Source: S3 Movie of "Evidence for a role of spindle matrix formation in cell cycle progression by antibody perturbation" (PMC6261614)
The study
The authors inject antibodies or drugs into living syncytial Drosophila embryos, in which many nuclei divide in a shared cytoplasm, and film fluorescent proteins by confocal microscopy. They ask what the spindle matrix, a proposed membrane-less protein assembly around the microtubule spindle, does in mitosis.

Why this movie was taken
It is the control for injections of an antibody against the spindle matrix protein Chromator. This embryo received an antibody against GST (mAb 8C7) at interphase; filming starts at metaphase of the first cell cycle after injection. Megator-YFP (green) marks Megator, a nuclear and spindle matrix protein; Tubulin-mCherry (red) marks tubulin and microtubules. Three panels show the same field: merge (left), green (middle), red (right). The printed clock runs from 0 to 33 min 49 s; about 189 distinct images among 378 frames, so roughly 11 s between images. No scale is given.

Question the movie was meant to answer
How do the nuclei, Megator and the microtubules behave over time after injection of the control antibody?

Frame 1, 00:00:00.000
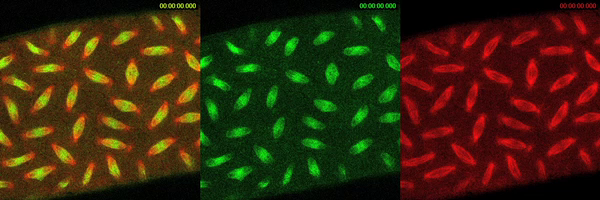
This is a syncytial Drosophila embryo, in which many nuclei share one cytoplasm and divide almost in step, driven by oscillating Cdk1-cyclin B activity without cytokinesis between divisions. In these embryos mitosis is known to be semi-closed: the nuclear envelope opens mainly near the centrosomes, tubulin enters the nuclear space, and membrane remnants surround the spindle. Megator, the fly Tpr homologue, lies in the interphase nucleus and at its pores; in mitosis it redistributes to the proposed spindle matrix, which may help concentrate tubulin and spindle regulators. The anti-GST antibody should have no target here, so this embryo tests whether injection itself disturbs the cycle, the baseline for judging Chromator antibody.

The nuclei are now in metaphase. Every nucleus in view has built a compact, bipolar, tapered spindle, with tubulin in lengthwise bundles that are probably kinetochore and interpolar fibres. Megator fills the spindle body, while tubulin reaches beyond it to the poles, so Megator's distribution does not simply copy the microtubules. Chromosomes are unlabelled, so their alignment is inferred from spindle shape and the stated stage. The uniform stage across the field shows that synchrony and spindle assembly survived injection; whether the nuclei can exit mitosis and divide again remains to be seen.

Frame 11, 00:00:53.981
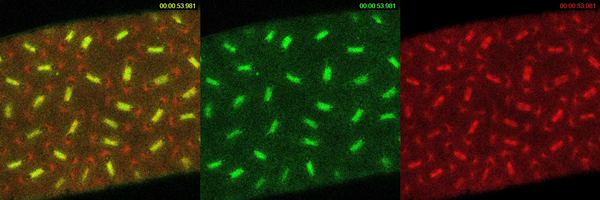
The nuclei have left metaphase and passed through anaphase within about a minute, so the anti-GST antibody did not block mitotic exit. APC/C-driven loss of securin and cyclin B probably triggered this. Spindles first lengthened slightly, then between about 20 and 45 s the tubulin linking each midzone to its poles disappeared, as expected if kinetochore fibres shorten while pulling chromatids poleward. What remains is a short central spindle, probably stable antiparallel interpolar bundles, flanked by separate polar asters. The dark gaps beside the asters probably hold the unlabelled chromosomes.

Megator retracts from the spindle ends and condenses onto the midzone, where it closely overlaps tubulin but is absent from the asters. It may be a matrix held between the separating chromosomes, or it may be bound to central-spindle microtubules; this overlap cannot distinguish them. It has not visibly entered daughter nuclei.

Some spindles changed roughly 10–20 s before others, especially those toward one end of the field, consistent with a mitotic wave through shared cytoplasm.

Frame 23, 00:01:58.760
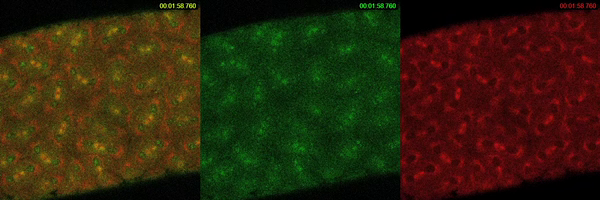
The nuclei are now in telophase: the spindle is being dismantled while daughter nuclei re-form. Megator leaves the midzone steadily, spreading into a weak cloud around each central spindle. Because this dispersal is staggered between neighbouring spindles, it is more likely release than photobleaching, and falling Cdk1 activity and phosphatases probably drive it.

Around 1:26–1:37 many midzones still hold sharp tubulin bundles while their Megator is already diffuse, so central-spindle microtubules alone are not enough to retain Megator. The bundles then narrow and shorten into small remnants, often paired spots, probably midbody-like packed interpolar microtubules, where some Megator persists.

On either side of each remnant, round tubulin-free areas become distinct from about 1:48, bordered by curved astral microtubules. These are probably the decondensing daughter nuclei, whose re-forming envelopes exclude tubulin. Faint Megator appears at some of them by 1:59, perhaps the first return to chromatin or assembling pores, but filled nuclei are not yet visible.

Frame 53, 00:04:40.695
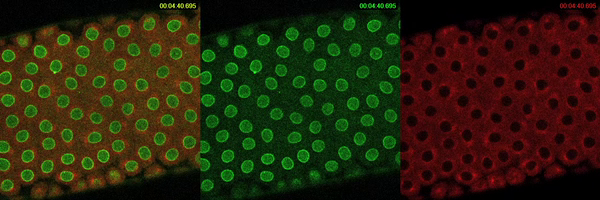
The daughter nuclei have rebuilt import-competent envelopes and entered interphase, so the control embryo completes mitosis. Megator first gathers in small patches at the re-forming nuclei, and by 2:52 fills most of them weakly as the last tubulin midzone remnants fade. Over the next two minutes the nuclei enlarge and round up, Megator brightens inside them, and the surrounding cytoplasm darkens. This fits import of the dispersed pool, although new synthesis could contribute.

A Megator rim becomes distinct only around 3:46, then sharpens. Filling before rim suggests that working pores import Megator before it docks on their nuclear baskets, as reported for vertebrate Tpr; a faint early rim could simply be unresolved. Nuclei toward one end and the margins lead, continuing the earlier wave.

Tubulin stays out of every nucleus, showing that the barrier is sealed, while the asters relax into a diffuse cytoplasmic network with weak perinuclear enrichment. The nuclei are now evenly spaced, probably by microtubules and actin.

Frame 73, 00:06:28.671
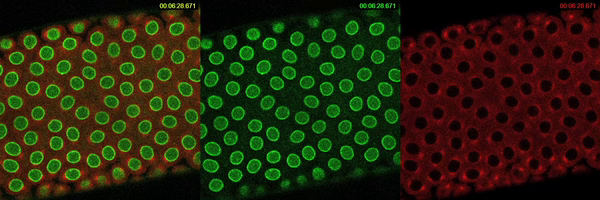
The nuclei are in interphase and growing, with envelopes that remain sealed and probably keep importing. Their cross-sections widen by roughly a sixth in area while the cytoplasmic Megator haze falls further. Megator's rim brightens steadily, but the level inside stays flat, so the rim goes from about a fifth to about two fifths brighter than the interior. Because the nuclei enlarge at constant interior level, the Megator they hold still rises; continued import with docking on the baskets of newly added pores fits best. Some of the growth may come from a small focus change, because nuclei at the curved embryo margin gain clearer outlines around 5:34.

A bright Megator spot on one nucleus shrinks into its rim. It is probably not a cluster of stored pores being absorbed: annulate lamellae do feed pores into fly blastoderm nuclei, but those pores lack Megator, which joins only after insertion [PMC4967450]. One spot cannot settle what it is.

Tubulin remains excluded from all nuclei, and its cytoplasmic network concentrates in perinuclear patches, probably around centrosomes. No spindle is forming. Lagging nuclei now nearly match their neighbours, as shared cytoplasm would allow.

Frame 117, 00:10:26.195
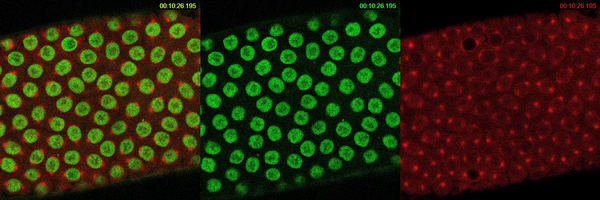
The nuclei have entered the next mitosis, so the control embryo has restarted its cycle. Tubulin concentrates into compact foci, often paired on opposite sides of a nucleus, probably duplicated centrosomes maturing as Cdk1 activity rises. Megator's rim keeps its brightness until the barrier opens; what changes is the interior, which brightens from about 9:00 and becomes mottled. The rim, about two fifths brighter than the interior before that, is only about a fifth brighter when tubulin begins to enter, and the difference vanishes within about half a minute afterwards. Some Megator may leave the pore baskets early, or import may raise the interior, but most of the rim is lost with the barrier rather than before it.

Between 9:53 and 10:26 tubulin enters nearly all nuclei, most within about 15 s of each other, while cytoplasmic tubulin falls. Two near the embryo margins still exclude it, and one clearly keeps its Megator rim, again linking rim loss to opening in individual nuclei. Megator stays in the nuclear space although tubulin gets in. It may be held by a matrix or chromatin, or be too large to escape through partial openings. Its blotchy gaps are probably condensing chromosomes. No spindle has formed yet, so Megator's retention there does not require one.

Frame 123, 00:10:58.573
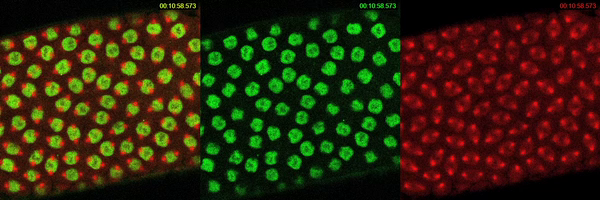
The nuclei are in prometaphase, and tubulin is now accumulating where they stood rather than merely leaking in. At 10:26 nuclear tubulin was about level with the cytoplasm; within roughly 20 s it exceeds it in almost every nucleus, as a mostly diffuse haze without clear bundles, reaching about 1.7 times by 10:58. Simple mixing would only equalise the two, so something either holds tubulin there (a matrix, local nucleation through Ran-GTP, or short microtubules too fine to resolve) or gives it more room. In an uninjected embryo of this study the ER wraps the forming spindle and stays out of it; in C. elegans oocytes, exclusion of organelles by such an envelope is enough to explain tubulin enrichment, and unpolymerised tubulin has been reported about 1.6-fold enriched in fly embryos [PMC11222656].

The two lagging nuclei lose their barrier too, the lower one by 10:37 and the upper by 10:48, about 10 s apart, so each envelope opens on its own schedule within the shared wave.

Centrosomal foci meanwhile grow into broad paired asters, and the tubulin domains become oval along the pole axis. Megator stays within these domains, but its round outline shrinks and becomes notched, often facing the asters, probably as microtubules press in at the poles. Internal gaps are probably condensed chromosomes.

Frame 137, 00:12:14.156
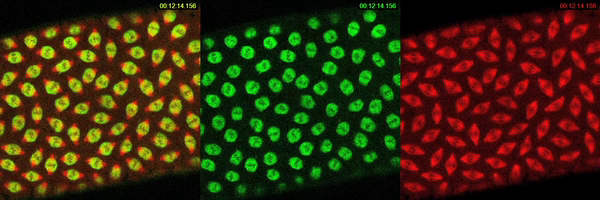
The nuclei have turned their diffuse tubulin domains into bipolar spindles and now look close to metaphase. Tubulin first fills the space between the paired asters, which are still distinct at 11:09. Between about 11:20 and 11:41 these become continuous, tapered spindles, and by 12:03 lengthwise bundles are clear. Tubulin in the spindles keeps rising while the level between them hardly changes, so the spindles probably draw on a wider cytoplasmic pool than the gaps seen here. Centrosomal growth, chromatin-driven nucleation and augmin-dependent branching probably supply microtubules, while motors and crosslinkers bundle them. Tubulin enrichment thus preceded visible bundles, consistent with a matrix gathering tubulin or with organelle exclusion, but unresolved short microtubules would look the same.

Megator loses most of its notched outline and becomes smoother and often oval along the spindle axis. It stays rounder than the spindle and stops short of the poles, so it adapts to spindle shape without simply coating microtubules. From about 11:30 many Megator domains show a dark bar across the spindle axis, probably chromosomes congressing and excluding Megator. No spindle has entered anaphase.

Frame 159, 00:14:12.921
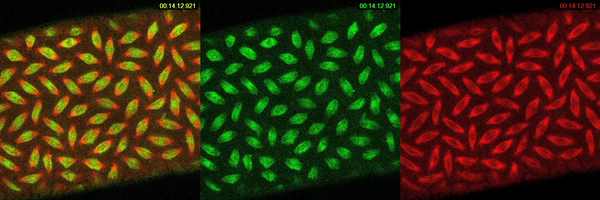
The spindles stay bipolar and change only modestly for about 1.5 min, consistent with metaphase while the checkpoint waits for all kinetochores to attach. Megator, meanwhile, is remodelled from a nucleus-shaped domain into a spindle-shaped one: it slowly becomes oval and pointed through 13:30, then narrows and lengthens faster between 13:51 and 14:13. It still stops short of the poles. Spindle microtubules probably mould a deformable Megator assembly. The surrounding membrane may shape it too, since in an uninjected embryo of this study the ER stays wrapped round the spindle through metaphase. Megator binding directly to the microtubules would also fit, especially now that the two shapes match more closely.

Megator also dims within the spindles while its cytoplasmic haze rises, suggesting that some escapes; bleaching alone would not raise the haze.

The dark bars attributed to chromosomes fade by about 13:51. By 14:13 the spindles are slightly longer and slimmer, with lengthwise tubulin bundles. This resembles the movie's start and may mark anaphase onset, but no isolated midzone has appeared, and chromatid separation cannot be seen directly.

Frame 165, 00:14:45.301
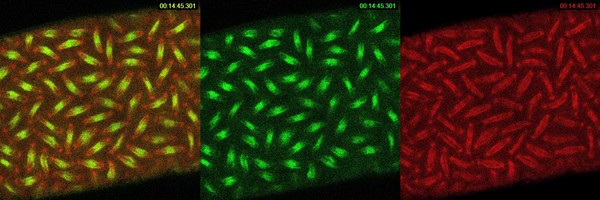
The nuclei have now entered anaphase, the second since injection, so the control embryo completes a full cycle in roughly 14 min and passes its checkpoint again. The spindles first slim and lengthen at 14:23, then by 14:34 many change from tapered spindles into longer, straighter-sided rods while tubulin along them dims. Motors sliding interpolar microtubules apart, together with shortening kinetochore fibres, probably drive this. Small tubulin foci, probably centrosomes, stand out at many poles by 14:45.

Megator withdraws from the spindle ends and concentrates toward the middle, its ends fraying into streaks at 14:34 before becoming compact central blocks in many spindles by 14:45. Tubulin still runs well beyond these blocks, so Megator begins leaving the outer spindle before the microtubules there disappear. It may prefer antiparallel midzone bundles, or a matrix may contract between the chromatids; separating chromosomes, unlabelled here, might also exclude it. Some neighbours remain broader, so onset is slightly staggered.

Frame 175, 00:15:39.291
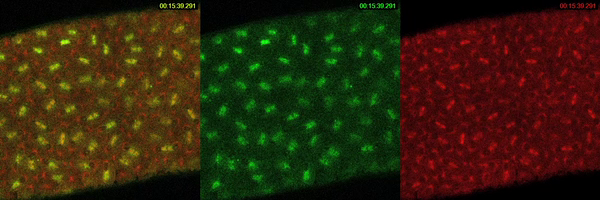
The nuclei complete anaphase and begin dismantling the Megator assembly, repeating the order seen in the first division. Between about 14:56 and 15:17, tubulin disappears between midzone and poles, leaving short central bundles and separate asters. Kinetochore fibre shortening and loss of the remaining outer microtubules probably cause this. Some spindles are still full rods at 14:56 while neighbours already have isolated midzones, so exit stays slightly staggered.

Megator's frayed ends retract further until it forms compact midzone blocks. It had begun leaving the outer spindle before tubulin did, so microtubule loss there cannot be the sole trigger. From about 15:28 Megator dims and its edges blur while the cytoplasmic haze rises, indicating release, probably as Cdk1 substrates are dephosphorylated. By 15:39 many Megator clouds are faint and wider than the sharp tubulin bundle they surround, while a few near the upper margin stay bright. Again, central-spindle microtubules alone do not retain it. No daughter nucleus has visibly filled with Megator.

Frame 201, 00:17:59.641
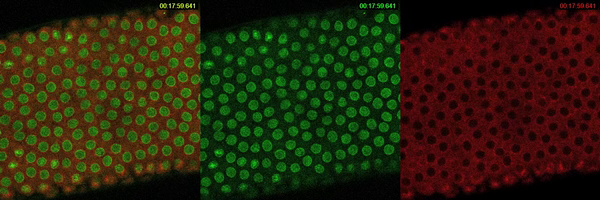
The nuclei exit their second mitosis since injection and re-enter interphase, roughly doubling in number, which fits successful segregation without cytokinesis. By 16:22 tubulin is fading from the midzones, and small tubulin-free areas mark re-forming nuclei while most Megator is still a cytoplasmic haze. Megator then collects as faint patches by 16:44, fills many nuclei by 17:05 and brightens rapidly as the haze clears. Barrier formation before filling supports import of the released pool.

Megator's rim again follows filling: in the typical nucleus it reaches the level of the interior only near 17:59, almost a minute after filling, though leaders toward one end show rims sooner. This repeats the order of the first division and fits import before basket docking, although a faint early rim would be hard to resolve in nuclei this small. By 17:59 many rims are becoming distinct.

A few nuclei near both margins carry bright Megator clumps, perhaps from late disassembly, since Megator persisted longest near the upper margin; their fate is unclear. The embryo margin becomes scalloped with tubulin-rich bumps, as in the previous interphase, probably cortical buds over centrosomes of surface nuclei.

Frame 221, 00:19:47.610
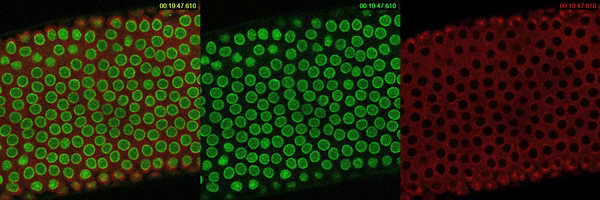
The nuclei are in interphase again and growing behind sealed envelopes. Their Megator outlines and the tubulin-free areas widen together, so this is probably real enlargement driven by import. Megator's cytoplasmic haze keeps clearing while its rim brightens and the interior does not, and by 19:04 most nuclei have a crisp ring. As in the previous interphase, imported Megator is probably docking on the baskets of newly inserted pores.

The fate of the Megator clumps is now clearer: most spread within their nuclei rather than leaving them. Some of these nuclei gain a rim and come to resemble their neighbours, but several near the margins stay bright and evenly filled, with little rim and a shallower exclusion of tubulin. Late envelope or pore assembly could leave Megator in the nucleoplasm and the barrier weak, perhaps after faulty segregation, although oblique sections at the curved surface would also hide a rim and blur the tubulin-free area.

Tubulin remains a cytoplasmic network with weak perinuclear enrichment, brightest in the buds along the margin. No spindle is forming.

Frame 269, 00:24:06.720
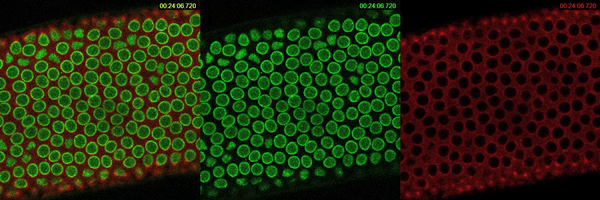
The normal nuclei continue a longer interphase, growing behind sealed envelopes. They and their tubulin-free areas widen together, by about a tenth in diameter, and the Megator rim sharpens while the interior becomes dimmer, so Megator is probably still being imported and docking on new pores. About seven minutes after refilling, no rim is fading and tubulin forms no spindle; in the previous interphase, the rim began to lose contrast after about six and the barrier opened after seven. Such lengthening is known for later syncytial cycles, as slower Cdk1 activation and checkpoint signalling take effect.

The rimless nuclei diverge. Several near the upper margin and a few farther inside fail to grow, and from about 22:40 they become clearly angular or lobed, with patchy Megator and shallower tubulin exclusion. Ringed neighbours lie beside them, which weakens the earlier oblique-section explanation for these ones. They probably have defective envelopes or pores, perhaps after faulty segregation. In other fly embryos, damaged nuclei sink from the cortex; several marginal ones dim here, but sinking is not demonstrated. Their cause, including injection damage, is unresolved.

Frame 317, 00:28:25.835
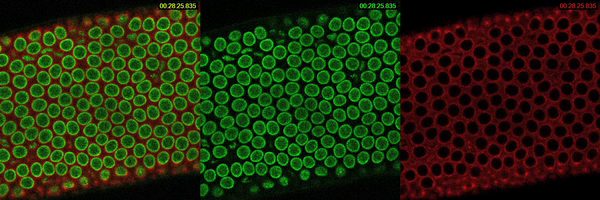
The normal nuclei remain in interphase, now more than 11 minutes after Megator refilled them. They keep excluding tubulin, which forms no spindle, and widen by only about 6%, with no further growth after about 26:50, so import-driven expansion has probably run its course. Megator's interior level drifts down while the rim holds, so the rims reach their greatest contrast, about two thirds brighter than the interior, and keep it at 28:25. Nothing in Megator yet announces mitosis.

The defective nuclei now separate into two fates. Those wedged among ringed neighbours, near the upper margin, the lower margin and farther inside, shrink steadily to slivers and fragments, while their tubulin-free areas narrow with them, so the nuclei themselves are leaving the plane or collapsing rather than only losing Megator. This fits nuclear fallout, in which damaged nuclei drop from the cortex, although depth is not shown. Several rounder marginal nuclei instead gain rims, so these were probably delayed or cut obliquely rather than defective. Removing faulty nuclei would protect the remaining layer.

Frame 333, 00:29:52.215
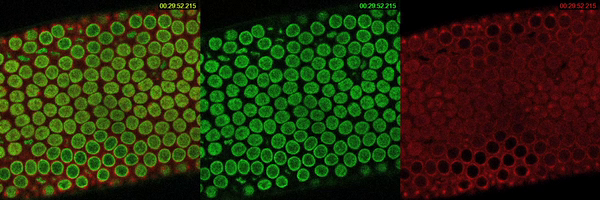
The nuclei have entered the third mitosis since injection, nearly 12 minutes after Megator refilled them, against about 7 in the previous interphase. Their barrier opens in a wave: tubulin first seeps into a few nuclei toward one end by 28:47, then into nuclei at both ends and across the middle, while a cluster near the lower margin and several near the upper margin still exclude it at 29:52. This spread is about three times that of the last mitosis, in keeping with the known slowing of mitotic waves from cycle to cycle [PMC3813724]. Individual nuclei fill over several tens of seconds, suggesting that pores become leaky rather than the envelope rupturing.

Megator's rims keep full contrast until about 20 s before their own nucleus opens; they are then lost from view as the interior brightens, and they persist in the laggards. Rim loss therefore belongs to the opening itself, even more closely than in the previous mitosis. Megator remains inside. In the earliest-opening nuclei, tubulin already exceeds the surrounding cytoplasm before clear spindles appear, again suggesting a matrix, organelle exclusion or unresolved microtubules. The defective nuclei remain as Megator-positive slivers that still exclude tubulin.

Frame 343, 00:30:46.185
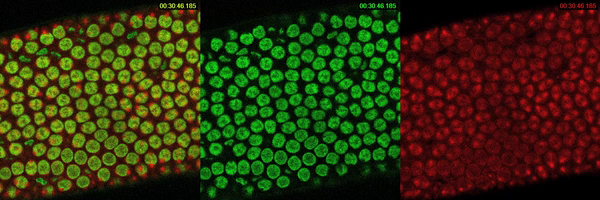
The last of the normal nuclei now open, so the permeability wave completes its pass across them while the leaders move into prometaphase. The cluster near the lower margin fills with tubulin in sequence, its edges first and its core between about 30:13 and 30:35. Each nucleus darkest at the start takes several tens of seconds to fill, and the perinuclear tubulin ring fades as it does, again suggesting gradual leakage through dismantling pores.

The field now holds successive stages side by side. The latest nuclei contain only diffuse tubulin and stay round with faint Megator rims, whereas those opened earlier exceed the cytoplasm and carry paired bright foci, probably centrosomal asters. Several intermediate nuclei become enriched before clear foci appear, as in the previous mitosis, though short unresolved microtubules remain possible.

Megator stays in the nuclear space after its rims go, becoming blotchy and notched in leading nuclei, probably from condensing chromosomes and invading asters. No bipolar spindle is clear yet. The defective slivers near the upper margin do not follow their neighbours: they still shut tubulin out at 30:46, so although shrunken they keep a barrier and respond late, or not yet, to the mitotic signal around them.

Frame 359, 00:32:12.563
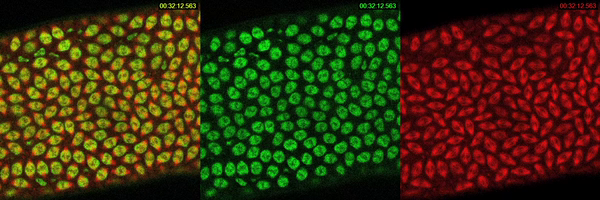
The nuclei turn from staggered prometaphase into nearly uniform bipolar spindles, so the control embryo builds its third set since injection. Leaders toward one end and across the middle become tapered by about 31:07. The last-opened cluster near the lower margin is then still round and diffuse, exceeds the cytoplasm by about 31:29 without clear bundles, and has mostly formed spindles by 32:12. Tubulin enrichment keeps the stagger set by barrier opening: nuclei that opened late also accumulate tubulin late, by a similar interval, so each spindle probably starts its own clock when its envelope opens. The field looks uniform only because the leaders have reached a plateau. Enrichment again precedes visible bundling, which fits a matrix, organelle exclusion or unresolved microtubules.

Megator loses its last rims and stays in smaller, notched domains, rounder than the spindles and short of their poles. Dark bars across many probably mark congressing chromosomes. One central spindle stays dim in both markers, perhaps because it is deeper or faulty. The defective slivers near the upper margin admit tubulin only between about 30:56 and 31:18, after every normal nucleus, and fill no further than the cytoplasm; they form no clear spindles. No anaphase is visible.

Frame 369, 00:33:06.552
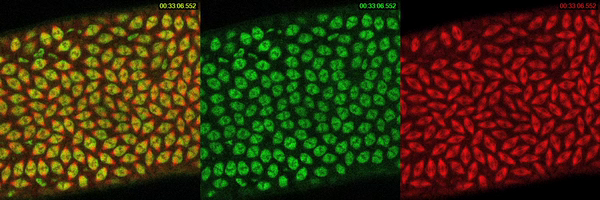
The nuclei hold bipolar spindles and advance through late prometaphase toward metaphase, with no anaphase visible. Tubulin stands out more clearly against the cytoplasm, and the last-opened nuclei near the lower margin now match their neighbours in spindle shape. Microtubule growth and bundling are therefore probably close to steady state while kinetochores finish attaching and the checkpoint delays APC/C.

Megator changes more slowly. Its domains dim slightly and many become a little more oval or pointed along the spindle axis, while its cytoplasmic haze rises slightly, suggesting limited escape as in the previous metaphase. The domains still stop short of the poles and remain rounder than the spindles, so a mature spindle shape again precedes Megator's remodelling. Late-opening groups near the margins keep brighter Megator, perhaps because they have had less time to lose it. Dark bars persist, probably chromosomes aligning.

The dim central spindle and Megator-positive slivers do not recover, and the slivers still form no clear spindles.

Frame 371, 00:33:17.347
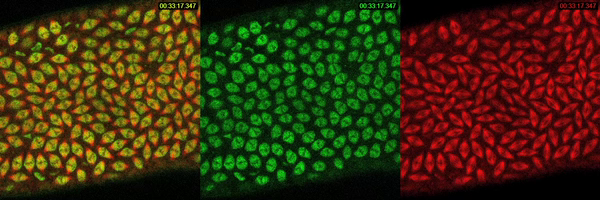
The nuclei remain in a metaphase-like state for these 11 seconds: every normal spindle stays bipolar and tapered, no tubulin midzone separates from its poles, and no anaphase is visible. The checkpoint has probably not yet released APC/C throughout the field.

Megator shows the only possible progress. Its dark gaps, probably chromosomes, become less distinct in many nuclei, and some domains look slightly more pointed, as they did when Megator began adopting the spindle shape in the previous metaphase. However, the embryo margins, spindles and slivers all shift together, so the whole embryo or its cortex moved rather than individual spindles; a small accompanying focus change could also soften the gaps. Megator still stops short of the poles, so the assembly remains distinct from the microtubules. The defective slivers persist without forming clear spindles.

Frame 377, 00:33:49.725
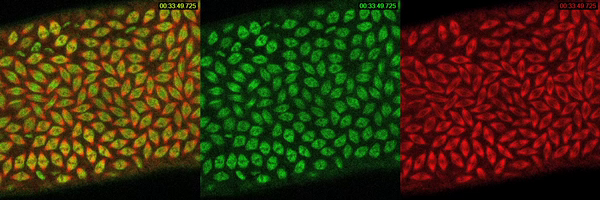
The spindles are leaving the metaphase pause, and Megator is again remodelled from a nucleus-shaped domain into a spindle-shaped one. In about 30 s most Megator domains across the middle of the field narrow, lengthen and become pointed, their dark chromosome gaps fade and the cytoplasmic haze rises. The softening noted at 33:17 was therefore probably real progress.

The spindles there also become slightly longer and dimmer, with clearer lengthwise bundles, as they did just before the second anaphase. At one end of the field a few Megator domains already look compact with frayed ends, so anaphase is probably beginning there as APC/C activates. No isolated midzone appears, and chromosome separation cannot be seen.

The last nuclei to open, near the lower margin, and some near the upper margin keep rounder, brighter Megator with dark bars, so the entry wave still orders remodelling. The movie ends before this third mitosis finishes, but the control embryo has already completed two mitotic exits and a full cycle between them.

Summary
The nuclei share one cytoplasm, so mitotic waves, probably of Cdk1 activity, keep them nearly in step. Starting at metaphase, they passed anaphase by 0:54. Megator condensed onto midzones, dispersed by 1:59, then refilled tubulin-excluding daughter nuclei from about 2:52 and formed rims by 3:46, consistent with import and then docking on pores. Between 9:53 and 10:26 tubulin entered most nuclei, and Megator's rims lost their contrast largely as this happened, while Megator itself stayed. Tubulin rose above cytoplasmic level by about 10:48, before clear bundles appeared; bipolar spindles followed by 12:03. Megator then adopted the spindle shape by 14:13, condensed centrally in anaphase (14:34–15:17), and dispersed from 15:28. Daughter nuclei refilled from 17:05, roughly doubling in number. The next interphase was longer, and the barrier opened from about 28:47 to 30:35 in a wave about three times more spread out. Spindles were nearly uniform by 32:12. At 33:49 the third set was being remodelled, with anaphase probably starting at one end.

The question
The movie answers this clearly for this embryo. After anti-GST injection, nuclei keep cycling: spindles at 0:00 give way to nuclei opening at 10:26, midzones at 15:39, opening nuclei again at 29:52 and spindles at 33:49, with more nuclei each time. Megator alternates between nucleus and rim, a spindle-associated domain, the midzone and a cytoplasmic haze. Tubulin is excluded in interphase, enters at mitosis and forms bipolar spindles. The control antibody therefore did not arrest the cycle, but some nuclei became defective. The third mitosis is unfinished, chromosomes are unlabelled and this is one embryo. The movie cannot itself show what blocking Chromator does.

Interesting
1. Tubulin exceeds cytoplasmic level in the nuclear space before bundles are visible, in both mitotic entries filmed. A matrix may retain it, organelles kept out of the spindle space may leave it more room, as suffices in C. elegans oocytes [PMC11222656], or short microtubules may be unresolved. The order is fairly sure, the cause is not. Test: after colchicine, compare enrichment of tubulin with an inert protein of similar size; equal enrichment would favour exclusion.

2. Megator disperses while sharp central-spindle bundles persist (1:26–1:37, 15:39), so those microtubules alone do not retain it. Release could follow dephosphorylation. I am confident of the uncoupling and unsure of the trigger. Test: inject non-degradable cyclin B or phosphatase inhibitors, and measure Megator turnover by photobleaching.

3. Some nuclei never gain rims after the second division and turn angular from about 22:40, then into slivers. Some of these slivers admit tubulin only at about 30:56–31:18, after all normal nuclei, and none builds a clear spindle. Neighbours continue, suggesting nuclear fallout that protects the layer. Their failure is fairly sure; sinking and injection damage are guesses. Test: take z-stacks with labelled histone and pores, and compare uninjected embryos and Chk2 mutants.

